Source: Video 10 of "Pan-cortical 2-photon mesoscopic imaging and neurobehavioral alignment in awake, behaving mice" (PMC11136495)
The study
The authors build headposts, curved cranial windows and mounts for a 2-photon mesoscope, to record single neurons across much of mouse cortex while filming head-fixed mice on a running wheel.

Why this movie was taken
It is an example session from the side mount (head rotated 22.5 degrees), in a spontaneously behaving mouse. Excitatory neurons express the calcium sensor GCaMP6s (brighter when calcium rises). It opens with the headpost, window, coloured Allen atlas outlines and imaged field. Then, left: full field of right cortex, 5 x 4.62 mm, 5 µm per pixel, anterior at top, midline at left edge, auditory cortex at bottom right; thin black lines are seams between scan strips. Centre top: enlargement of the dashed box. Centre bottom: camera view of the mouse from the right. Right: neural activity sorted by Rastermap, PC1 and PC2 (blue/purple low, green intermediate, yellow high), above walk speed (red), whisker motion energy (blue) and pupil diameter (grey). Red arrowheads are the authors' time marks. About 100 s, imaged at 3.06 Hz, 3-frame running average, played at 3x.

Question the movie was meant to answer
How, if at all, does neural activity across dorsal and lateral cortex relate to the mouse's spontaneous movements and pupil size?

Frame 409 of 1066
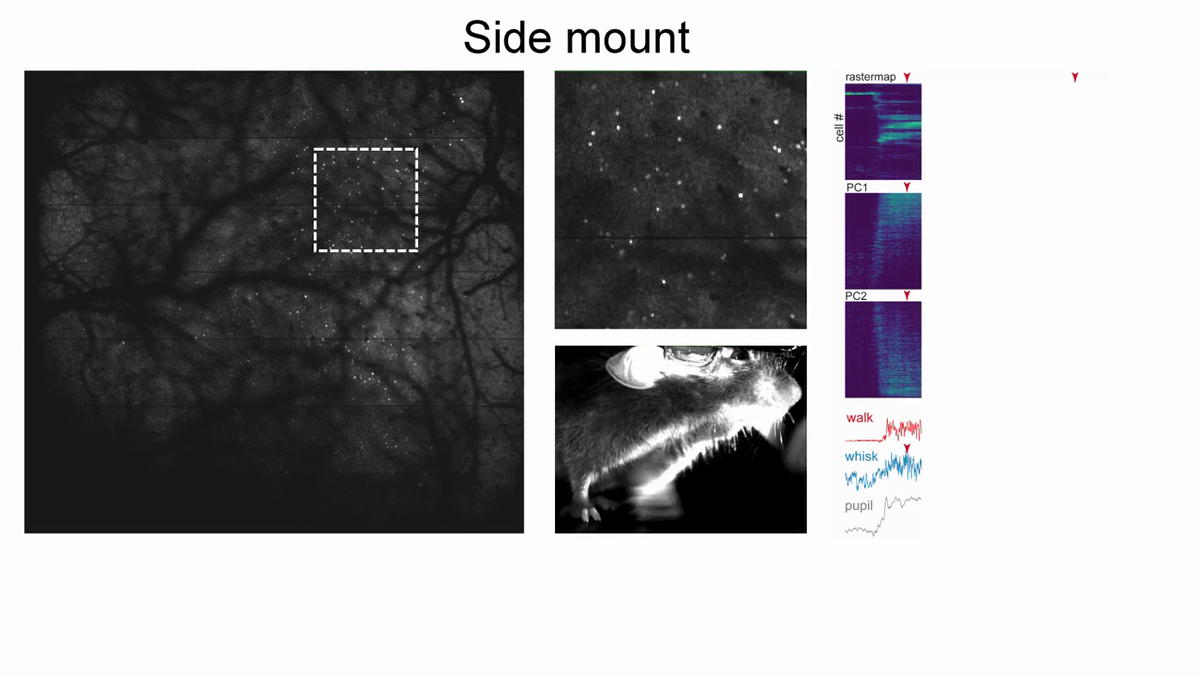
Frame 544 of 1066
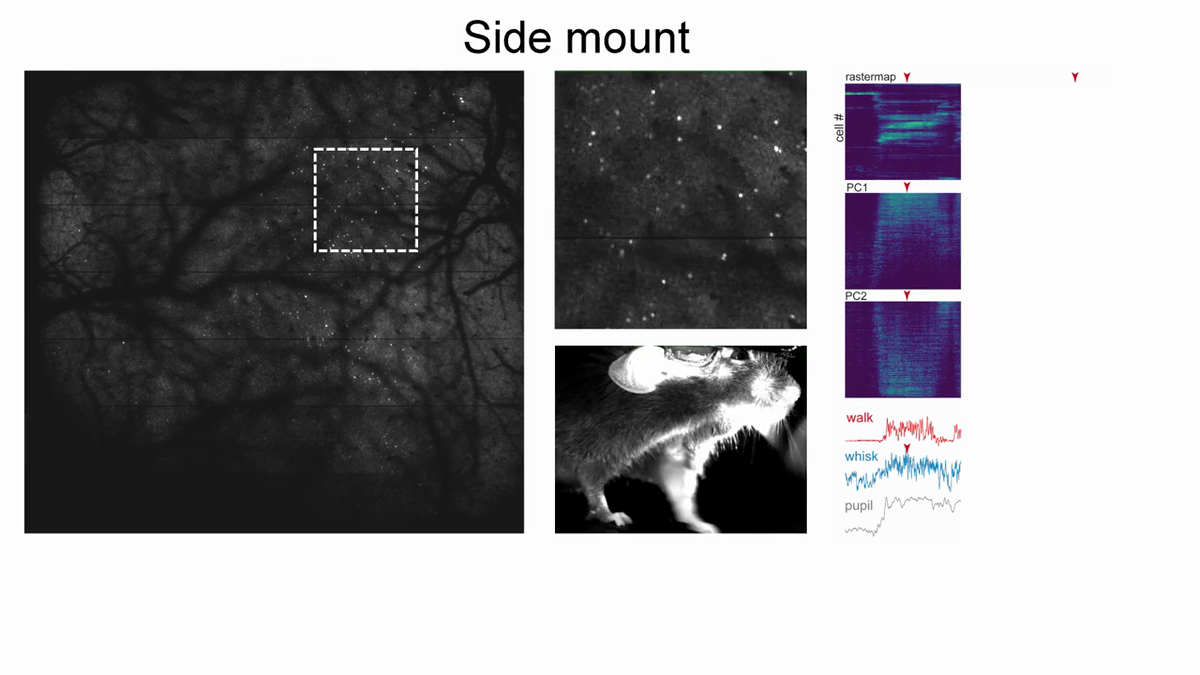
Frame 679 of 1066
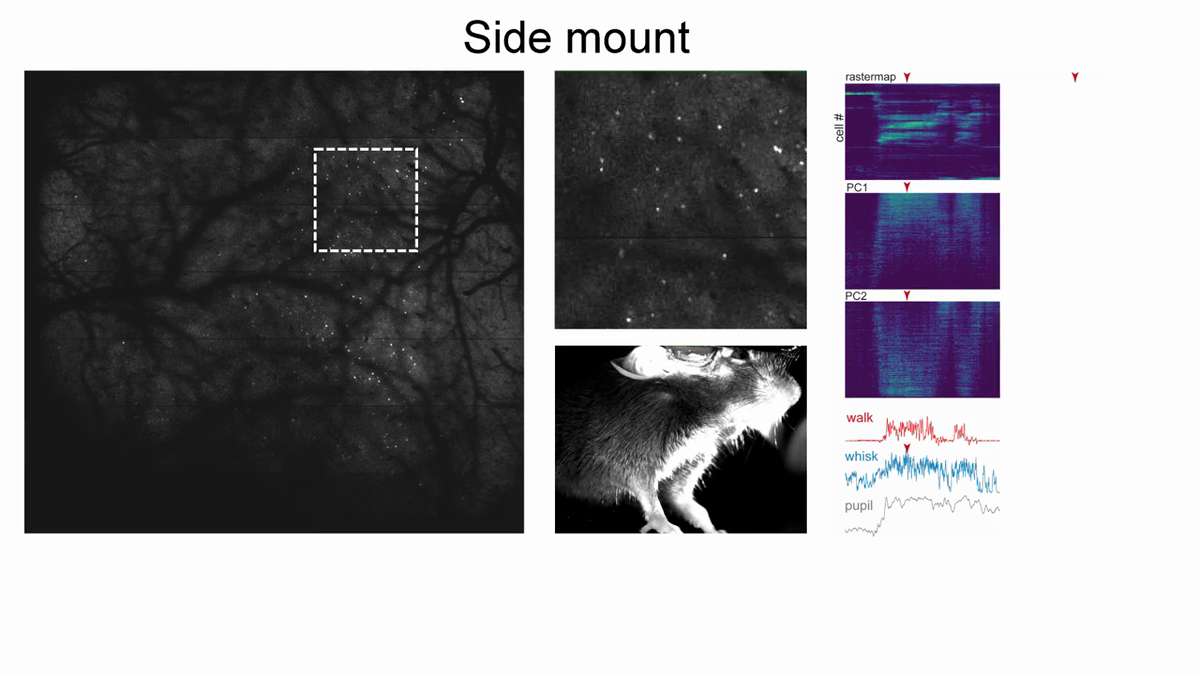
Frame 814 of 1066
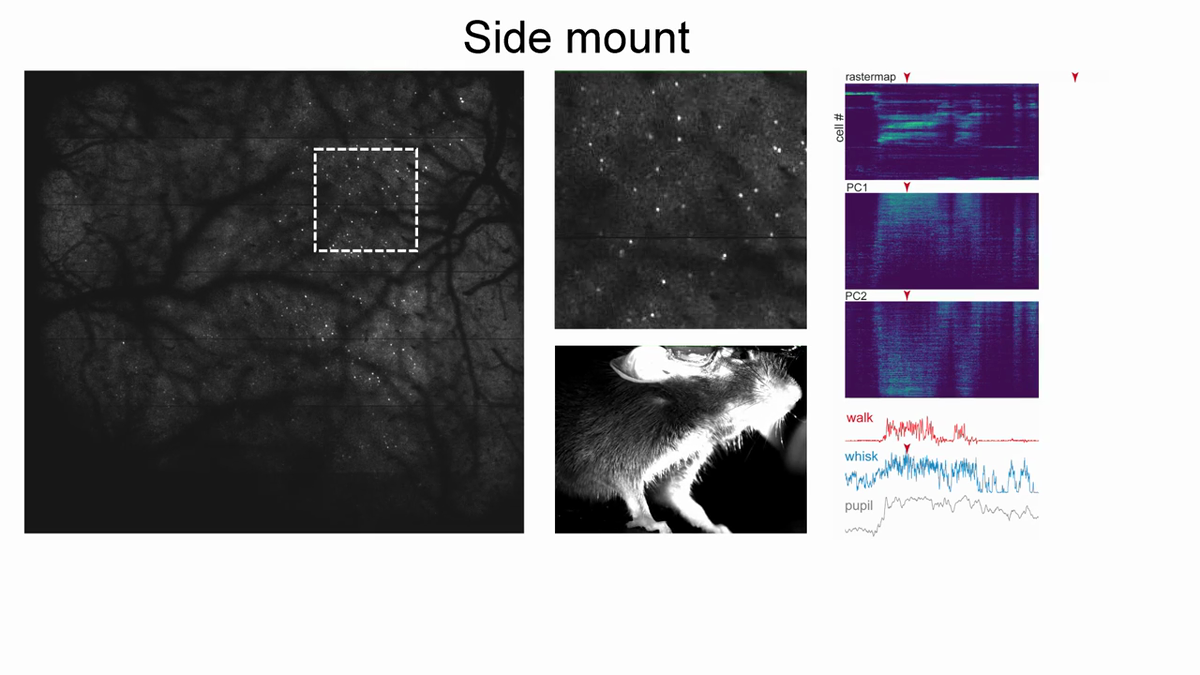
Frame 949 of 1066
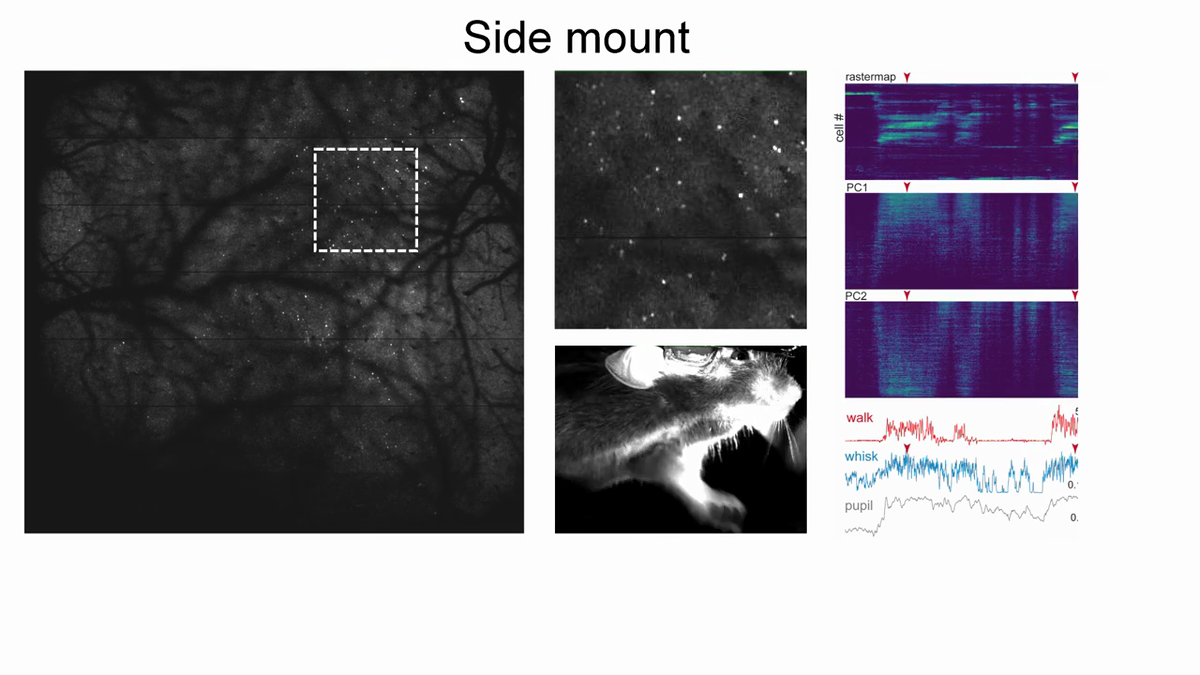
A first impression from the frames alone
Neighbouring running bands have different clocks: one peaks early and fades, the other ramps for about ten seconds. Seen: in the first long walk one middle band peaks within seconds and loses nearly half its signal while walking continues, while its neighbour keeps building. The third run recruits the early band before the slow one again. Established: GCaMP6s integrates over roughly a second, so the sensor alone does not explain a ten-second ramp. Inference: the slow group may integrate time in the run, neuromodulator build-up or distance covered, while the early group reports the transition. Progressive haemodynamic change or slow z motion could contribute.

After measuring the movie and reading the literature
Running-related cortical cells peak at staggered times
In the two longer runs of one movie, some groups of mouse cortical neurons flared at the start and faded while others peaked about ten seconds later, in a similar order both times, but whether single cells truly climb slowly or just switch on at different moments could not be settled.

The test that matters most, whether single cells climb slowly, could not be settled. A ramp clearly beat a step in 7 of 77 late cells in run 1 and 3 of 63 in run 3, but the same test flagged only 19 of 80 synthetic ten-second ramps and 2 of 80 synthetic steps. Deconvolution, and linking fluorescent spots to raster rows, cannot be done from this video.

What is seen is a staircase. In both long runs of this one movie, the lowest running rows peak within a few seconds of walking and fade, and others peak about 10-11 s after onset. Of 23 active display rows, 6 peak within 4 s in both runs and 5 at 8 s or later in both. Row timing agrees between runs (centre-of-mass rho 0.82), though rows are interpolated, and the short second run shows the order only weakly. The first reader's two bands do not each have a clock: each contains fading and more sustained rows. In run 3 the slow rows wait 3.7 s and then rise in 3.8 s, a delayed rise rather than a ten-second ramp.

Single spots support lateness better than early fading. Of 352 spots active in both runs, 53 were late in run 1 and 48 of these were late again (28.8 expected). Of 50 early ones only 7 were early again (2.7 expected) and 17 became late. The 48 repeat-late spots rise in a median 6.2 s in run 1, as a true ten-second ramp would, but in 3.0 s in run 3. Non-cell spots repeat less well (0.16 against 0.36), yet cell timing correlates 0.30 with local background, so some contamination is likely.

The cause is untested. I favour a range of onset times, sorted by lag and averaged 50 neurons per row. Neuromodulators are plausible: noradrenergic axons respond transiently and cholinergic axons stay active. Speed does not explain the climb in run 1 (rho 0.11), but in run 3 it falls as the slow rows rise (rho -0.84), so it is not excluded there. Time and distance cannot be separated with two runs.

The paper mentions 'either transient or sustained activity' for its dorsal session and shows uneven walk-group edges with z-correction off and on, but the passages and figures I read do not time the climb. The Rastermap paper already reports repeatable patterns up to tens of seconds and groups at the beginning and end of running. What remains new is only the measured delay and its order in two runs. Videos 8 and 9 gave no clear repeat.

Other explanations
1. Neuromodulatory time course (transient noradrenaline for early cells, sustained acetylcholine for others): about 20%. For: in PMC10238096 noradrenergic axons fall to 11% of peak by 2-3 s of whisking, cholinergic axons stay at 93%. Against: neither ramps for 10 s. Not measured here.
2. True elapsed-time or distance ramp: about 12%. For: 5 of 23 rows and 48 spots are late in both runs; run-1 rises are slow. Against: the run-3 band rise is a delayed 3.8 s step, and two runs cannot separate time from distance.
3. Behaviour within the run: about 8%. Slow rows do not follow speed or whisking in run 1 (rho 0.11, 0.06); in run 3 they rise as speed falls (rho -0.84, but speed also falls with time at -0.84), whisking -0.09. So speed cannot be excluded in run 3. Pupil could not be extracted reliably, and posture was not tested.
4. Haemodynamics, z-motion, neuropil or baseline: about 5%. Early and late cells show no position gradient (rho -0.06, 0.05); background falls 2.2 grey levels through run 1, but rises 0.45 in run 3, and cell index correlates 0.30 with its own background, so some contamination is likely. The paper's raster is neuropil-subtracted. Figure 4-S1 shows uneven walk-group edges by eye with z-correction both off and on. The 30 s rolling baseline is stated for Figure 6, not this movie.

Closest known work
PMC11706777 (Rastermap, opened), nearest. Same: spontaneous two-photon mouse sensorimotor cortex; repeatable patterns from hundreds of milliseconds to tens of seconds; different subsets at different times within running; groups at the beginning and end of running. Left as new: only the measured 10-11 s peak delay and the similar order in two runs.
PMC10238096 (opened). Same laboratory, transient noradrenergic vs sustained cholinergic axons. Differs: axons, no ramp.
PMC12712063 (opened). CA1 cells ramp down or up from run onset. Differs: hippocampus, rewarded integration task.
PMC6565743 (abstract only): layer differences in transient and sustained touch responses during running.
PMC5105162 (abstract only): phasic noradrenergic, sustained cholinergic activity.

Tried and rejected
Separate clocks per band: rejected. Lateral drift: rejected on the inset. Position gradient: none. Non-cell spots: repeat weakly. Step-vs-ramp test: run and calibrated, inconclusive. Speed and whisking correlations: run for two windows only; they come from picture traces. Pupil regression failed because the trace was too noisy. Not possible from this video: deconvolution of 8-bit, 3-frame-averaged data, linking spots to raster rows, and separating time from distance with two long runs.

